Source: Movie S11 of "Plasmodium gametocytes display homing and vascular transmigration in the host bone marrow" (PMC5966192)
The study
The authors use intravital microscopy of live, anaesthetised mice infected with the rodent malaria parasite P. berghei to study where its transmission stages (gametocytes, which live inside red blood cells) are found in host organs and how they behave there.

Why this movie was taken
It is one of several similar recordings of purified gametocytes in a UBC-GFP mouse, which expresses GFP in all tissues (green); vessel walls are visible because GFP accumulates there. The parasites express mCherry (red). No drug treatment is stated for this movie. Single panel. Printed labels: S, sinusoids; P, parenchyma; IV, vasculature (intravascular space). The organ is not named in the available caption; the study's intravital work centres on bone marrow and spleen. The printed clock runs from 0.0 to 39.8 s over 200 frames, about 0.2 s apart. The scale bar is probably 20 µm, as stated for the sister movies; the full legend of this one was not available.

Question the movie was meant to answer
How do individual gametocytes behave over time in the sinusoids, parenchyma and vasculature?

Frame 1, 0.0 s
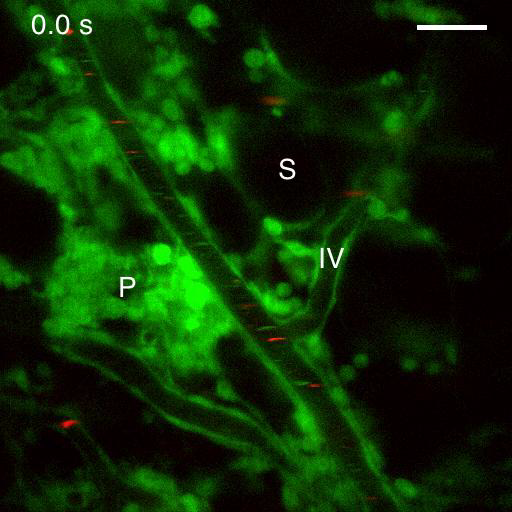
The tissue is probably bone marrow or spleen, where blood passes through narrow vessels and wide, slow sinusoids beside a parenchyma packed with host cells. GFP outlines the endothelium of a long straight vessel and the branch joining it (IV), and fills the crowded, rounded parenchymal cells (P), probably haematopoietic or immune cells. The lumens and the sinusoid (S) are dark, as expected if plasma and most red cells carry little GFP.

The mCherry gametocytes are non-dividing sexual stages inside red cells, so a parasite's movement depends on flow, on the deformability of its host cell and on any contact with vessel walls or tissue. Other work places much *Plasmodium* sexual development, including that of *P. berghei*, in the extravascular spaces of bone marrow and spleen (PMC9045723); the parasites must return to blood to reach a mosquito. The movie tests whether residence in each compartment means free flow, slowing or arrest.

At this moment the straight vessel is carrying several gametocytes. They appear as thin slivers because each crosses only a few scan lines before moving on, and GFP-positive blood cells or platelets are sliced the same way. Two parasites bordering the sinusoid look softer and fainter, probably because they lie off the focal plane; they too are flattened, so they are probably moving. One compact gametocyte beside a small vessel, away from P, may be stationary; one frame cannot tell. None is evident within the labelled parenchyma.

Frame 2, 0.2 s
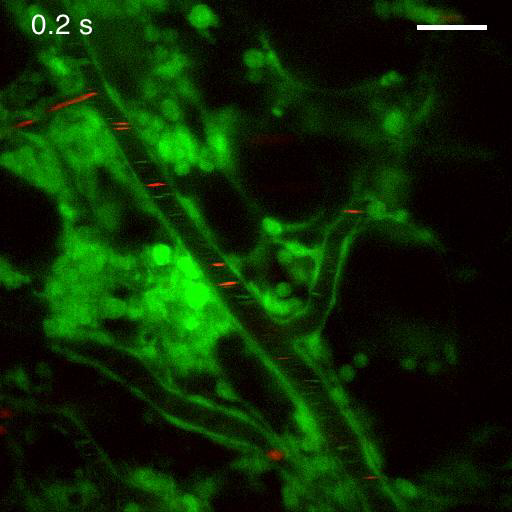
Blood flow is replacing the gametocytes almost completely within 0.2 s, while the GFP-positive endothelium and the packed parenchymal cells stay put. The straight vessel holds a new set of thin mCherry slivers, so its parasites are probably passively carried inside red cells with no sign of wall arrest. Individual cells cannot be matched between frames at this speed. A side channel meeting this vessel near its upper end also carries parasites, one drawn out to about 14 µm, far beyond red-cell length. A cell moving along with the scan is stretched like this, whereas one moving against it is compressed into a sliver, so the two vessels probably carry blood in different directions.

The compact gametocyte I thought might be stationary has gone, so it was not arrested; it was probably moving through a narrow capillary. Another compact one now sits where the lower vessel narrows, perhaps in transit too.

In the sinusoid, two faint, broad, flattened profiles have appeared, probably gametocytes passing above or below the focal plane; nothing identifies either with the one seen at the border 0.2 s ago. No gametocyte is evident within the labelled parenchyma.

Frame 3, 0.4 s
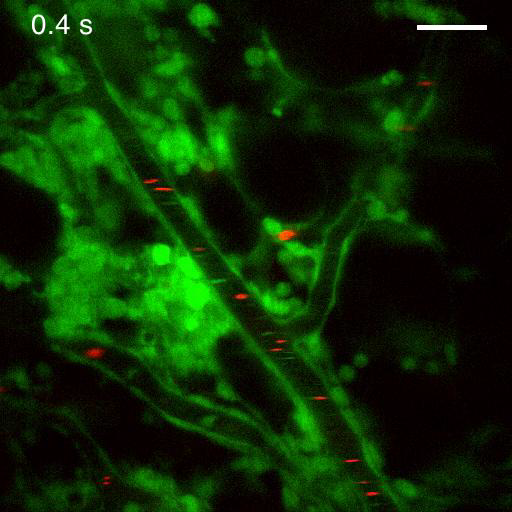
Blood flow has again cleared nearly every gametocyte seen at 0.2 s from its place, while endothelium and parenchymal cells hold position. The lower vessel may give the first usable track. The compact parasite at its narrow end has left, and a similar one now lies in the lumen near the opposite end, alongside the parenchyma. If this is the same cell, its host red cell travelled about 60 µm in one frame, nearly 0.4 mm/s. A compact profile does not exclude this, because scanning distorts a cell only modestly at that speed; two successive cells remain possible. A small GFP-positive cell has also appeared inside this vessel, as expected if host cells and parasites share the stream.

The straight vessel still carries only thin mCherry slivers, so its flow remains faster. A bright, compact gametocyte has appeared beside GFP-positive cells in the pocket between this vessel and its branch. It may be in a capillary or outside the vessels, and only persistence would suggest retention. The sinusoid's faint, broad profiles are gone, so those parasites moved on or left the focal plane.

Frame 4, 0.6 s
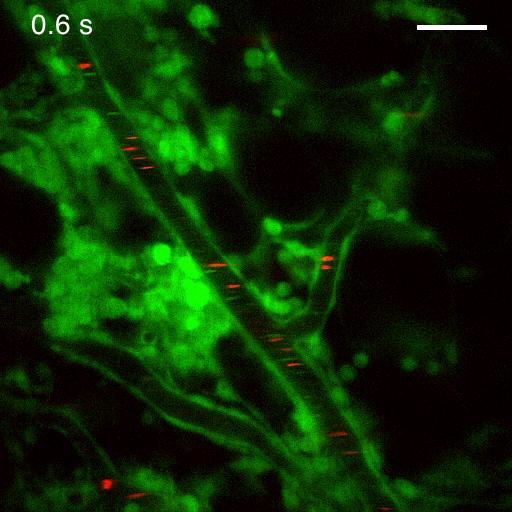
Flow has carried off both compact gametocytes I was watching. The bright one in the pocket between the straight vessel and its branch has gone while its GFP-positive neighbours stayed put, so it was not retained. A thin GFP-lined strand running from that spot toward the branch suggests it was passing through a capillary rather than sitting in tissue. The lower vessel has lost both its parasite and its small GFP-positive cell, so even this slower stream clears within 0.2 s.

Two closely stacked mCherry profiles now lie inside the branch's lumen, either two gametocytes in file or one cell caught in slices. The straight vessel again holds only a fresh set of slivers.

The best candidate for slowing is now a small channel below the lower vessel, where a compact gametocyte sits almost exactly where two slivers lay at 0.4 s. It may be one cell that paused, or successive cells following the same narrow path. The labelled parenchyma still shows no clear gametocyte.

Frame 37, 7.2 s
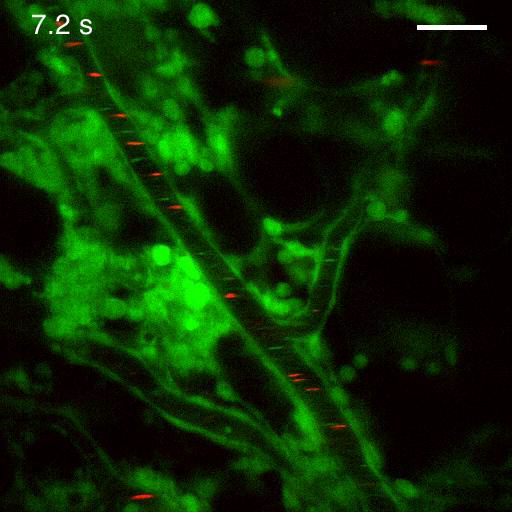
Six seconds on, the circulation is in a steady state: blood still delivers mCherry gametocytes to the same vessels, and none has accumulated. Endothelium and parenchymal cells keep their places, and the labelled parenchyma still shows no clear gametocyte. The straight vessel holds only thin slivers spread along its length, mixed with similarly sliced GFP-positive blood cells, so the parasites' host cells seem to travel like ordinary blood cells. Most slivers, parasite and host cell alike, lean across the vessel's axis rather than along it, which fits cells running against the scan, from the branch junction toward the side channel. Cells in the branch are compressed too, while the side-channel parasite at 0.2 s was stretched. Together these suggest that the straight vessel feeds both, as an arteriole would, though this rests on scan distortion rather than tracked cells.

The small channel that looked like the best site for slowing is now better explained by successive cells. Its compact gametocyte is gone, and another compact one at 6.8 s had left by 7.0 s. The lower vessel likewise held a thick gametocyte at 6.8 s and lost it by the next frame. Flow slower than in the straight vessel, without lasting arrest, fits both. A soft profile at the sinusoid's border may be a defocused gametocyte passing by.

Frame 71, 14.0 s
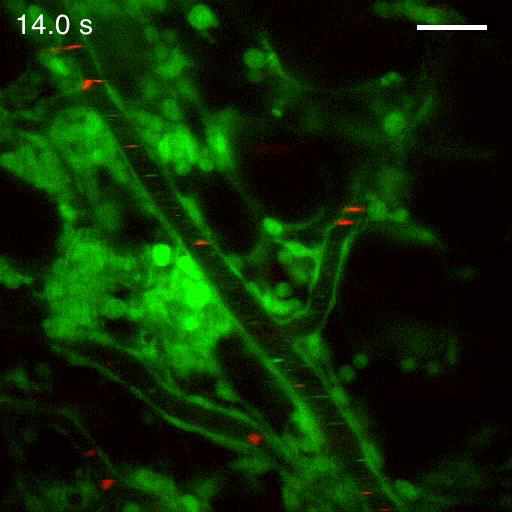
Blood flow is still carrying gametocytes through every vessel without depositing any, but transit speed clearly differs between vessels. In the straight vessel, about eight parasites lay near the branch junction at 13.6 s, half as many at 13.8 s and none there at 14.0 s, all passing as thin slivers. Random arrival in fast flow could produce a swing of this size. A thicker one lay against the wall there at 13.8 s but was gone 0.2 s later, so any contact was brief.

The small channel held a gametocyte in each of these three frames, at places a few micrometres apart. Reading them as one cell would give only 15–20 µm/s, but the shape and size changed each time, and this narrow path is occupied often enough for successive infected red cells to produce the same sequence. Slow movement of a single cell is therefore not established.

A compact gametocyte in the lower vessel is little distorted by the scan, so flow there is slower than in the straight vessel, and the cell need not be nearly stationary. The parenchyma remains free of obvious parasites.

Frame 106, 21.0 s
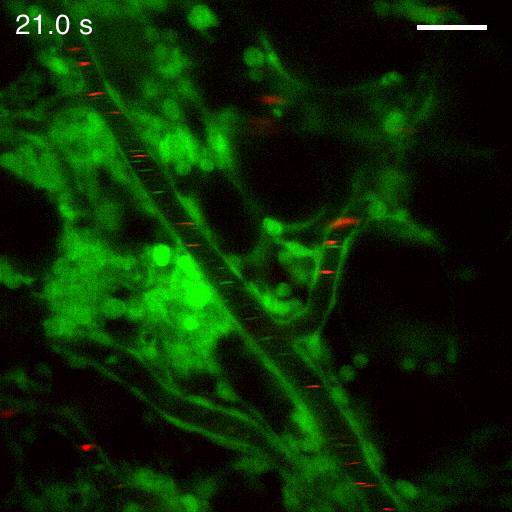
Blood flow keeps gametocytes in circulation: after seven more seconds none has visibly accumulated, and the endothelium and parenchymal cells hold position. In the straight vessel a run of mCherry parasites lay near the branch junction at 20.8 s and was gone by 21.0 s, which excludes adhesion and needs no more than chance grouping of fast cells.

The lower vessel offers another probable track. A compact gametocyte lay at its narrow end at 20.6 s and one near the opposite end at 20.8 s, the same order as at 0.2–0.4 s, giving about 57 µm in one frame, or roughly 0.35 mm/s. By 21.0 s it had left, and a small GFP-positive cell took its place.

In the small channel, a compact gametocyte occupied one spot at 20.6 s, was absent at 20.8 s, when a stretched one lay farther along, and another occupied the spot at 21.0 s. Successive infected cells therefore probably share this path.

Beside the sinusoid, a faint profile at 20.8 s was followed by a brighter one in nearly the same position. Parasites also lay there at 0.0 and 13.6 s, so two cells crossing the same in-focus spot are as likely as one drifting slowly. The parenchyma still shows no clear gametocyte.

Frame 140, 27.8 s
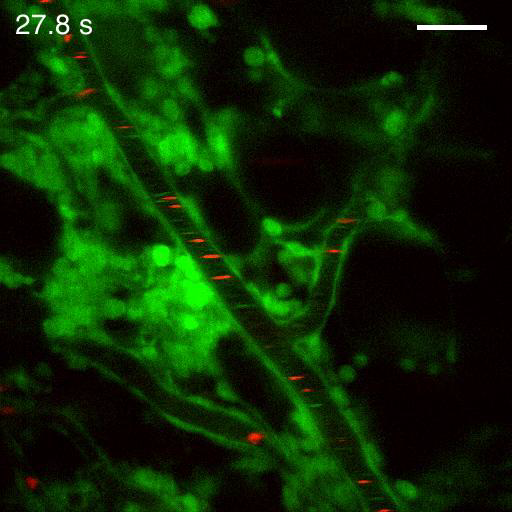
Blood flow still keeps every compartment clear: nearly seven seconds later, endothelium and parenchymal cells hold position, no mCherry gametocytes have accumulated, and the labelled parenchyma still shows none clearly. The parasite beside the sinusoid at 21.0 s was not arrested. That spot was empty at 27.2 and 27.4 s, and the faint profiles that followed lay in different places each time. They were broad and flattened, probably defocused gametocytes carried past fast enough for the scan to compress them.

The lower vessel is the most informative. It held no gametocyte at 27.2 s; a compact one lay at the narrow end at 27.4 s and one near the opposite end at 27.6 s. This is the third time that order has appeared one frame apart, and it again gives about 55 µm in 0.2 s, or roughly 0.35 mm/s. The compact gametocyte back toward the narrow end at 27.8 s is then best read as the next arrival in the same one-way stream.

A cell at this speed is scanned with little distortion. The thin slivers in the straight vessel imply much faster transit, probably around millimetres per second, consistent with an arteriole.

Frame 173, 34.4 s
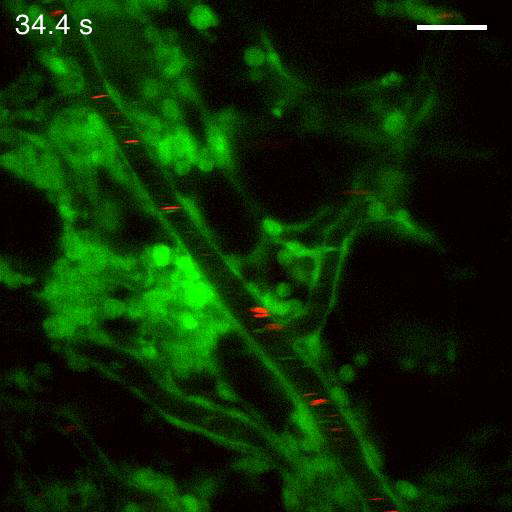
Blood flow still carries gametocytes through the tissue without visible accumulation: after 6.6 s the endothelium and parenchymal cells hold position, and the labelled parenchyma shows no clear parasite. In the straight vessel, several mCherry profiles, some thicker than usual, now lie close together beside the wall near the branch junction, where none sat at 34.2 s. Host red cells there may be slowed by the near-wall layer and by the flow dividing at the junction. A thick profile also appeared there briefly at 13.8 s, so slowing fits better than adhesion, although one frame cannot show whether this group clears. Thin slivers elsewhere indicate that the mainstream stays fast.

The lower vessel supports a steady one-way stream. A gametocyte lay at its narrow end at 34.0 s and one near the opposite end at 34.2 s, the order seen at 0.2, 20.6 and 27.4 s. If this is again one infected red cell, it covered about 60 µm in one frame, nearly 0.4 mm/s, and the vessel is now empty of parasites because it has moved on. No flow reversal is needed.

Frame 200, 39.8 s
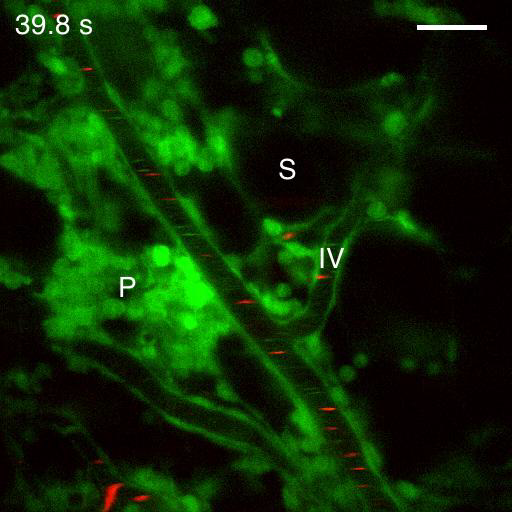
Blood flow keeps the gametocytes circulating to the end of the recording, without visible accumulation in any compartment. The group beside the wall near the branch junction had left its place by 34.6 s, so it was passing rather than adhering. About ten mCherry profiles crowded the straight vessel near there at 39.4 s and had dispersed by 39.6 s, again no more than chance grouping in fast flow would produce.

In the pocket beside the sinusoid, a compact gametocyte lies next to the GFP-lined strand, close to where one passed at 0.4 s and again at 36.0 and 38.8 s. This repeated, single-frame use supports a capillary route. Another gametocyte is in the branch lumen.

At a turn of the small channel, a large, bent gametocyte about 8 µm long has appeared. Similar long shapes lay at this same turn at 34.8 and 35.6 s and were not retained, so this is probably an infected red cell stretched in the image as it runs along with the scan and rounds the bend. Real deformation in the narrow turn may add to it, but the shape alone is no sign of motility or arrest.

The labelled parenchyma shows no clear gametocyte. In this plane, over 40 s, vessel speed probably dominates parasite behaviour; extravascular residence is not demonstrated.

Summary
Blood flow carries mCherry gametocytes, presumably inside red cells, through a stable tissue framework. GFP-positive endothelium and packed parenchymal cells kept their positions from 0.0 to 39.8 s, while vessel contents changed almost completely every 0.2 s. In the straight vessel the parasites stayed thin slivers, probably travelling at around millimetres per second, and their lean suggests that this vessel feeds its branch and side channel, as an arteriole would. The kymograph across it supports passive transport: mCherry spots last about one frame and never form a lasting track at either wall. The thicker profiles beside the wall at 13.8 and 34.4 s cleared.

The lower vessel is slower and can be followed. Gametocytes at its narrow end were repeatedly succeeded one frame later by one near the opposite end (0.2–0.4, 20.6–20.8, 27.4–27.6, 34.0–34.2 s), a one-way stream at roughly 0.35 mm/s. In no compartment did a parasite stay in place between frames more often than successive cells would by chance, so none was shown to be arrested. The labelled parenchyma showed no clear gametocyte.

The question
The movie answers partly. For the vasculature the answer is clear: gametocytes circulate freely, each vessel setting their speed. In the sinusoid, faint, broad, flattened profiles (0.2, 14.0, 27.8 s) and brief visits to one in-focus spot at its border (0.0, 13.6, 21.0 s) indicate passing parasites rather than retention, but focus limits any speed. In the parenchyma none was clearly seen, so behaviour there remains unanswered; one plane over 40 s cannot exclude parasites elsewhere. The legend for the series mentions static gametocytes, and a sister movie (S8) clearly contains them; none is evident here.

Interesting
1. Flow in the lower vessel is several times slower than in the straight vessel beside it, yet neither retains gametocytes. Slow flow alone may therefore not be enough for arrest. High confidence in one-way transit, moderate in the speed. Comparing infected with uninfected red cells by fast line scans with a plasma dye would show whether gametocytes lag at all.

2. Large, bent gametocytes recur at one turn of the small channel (4.8, 11.8, 23.8, 39.8 s) and long ones in the side channel (0.2, 36.6 s). Stretching by motion along the scan is the likeliest cause, with moderate confidence; real bending of the host cell may contribute. Imaging the same turn with the scan rotated, and a red-cell membrane label, would separate the two.

3. Parasites reach the straight vessel about as unevenly as random arrivals would: roughly nine are visible per frame, with no more scatter than chance and no carry-over between frames. Crowded moments thus need no trains or upstream release. Moderate confidence, because sampling every 0.2 s cannot follow a mouse heartbeat. Continuous line scans with the heartbeat recorded would test for pulsed delivery.

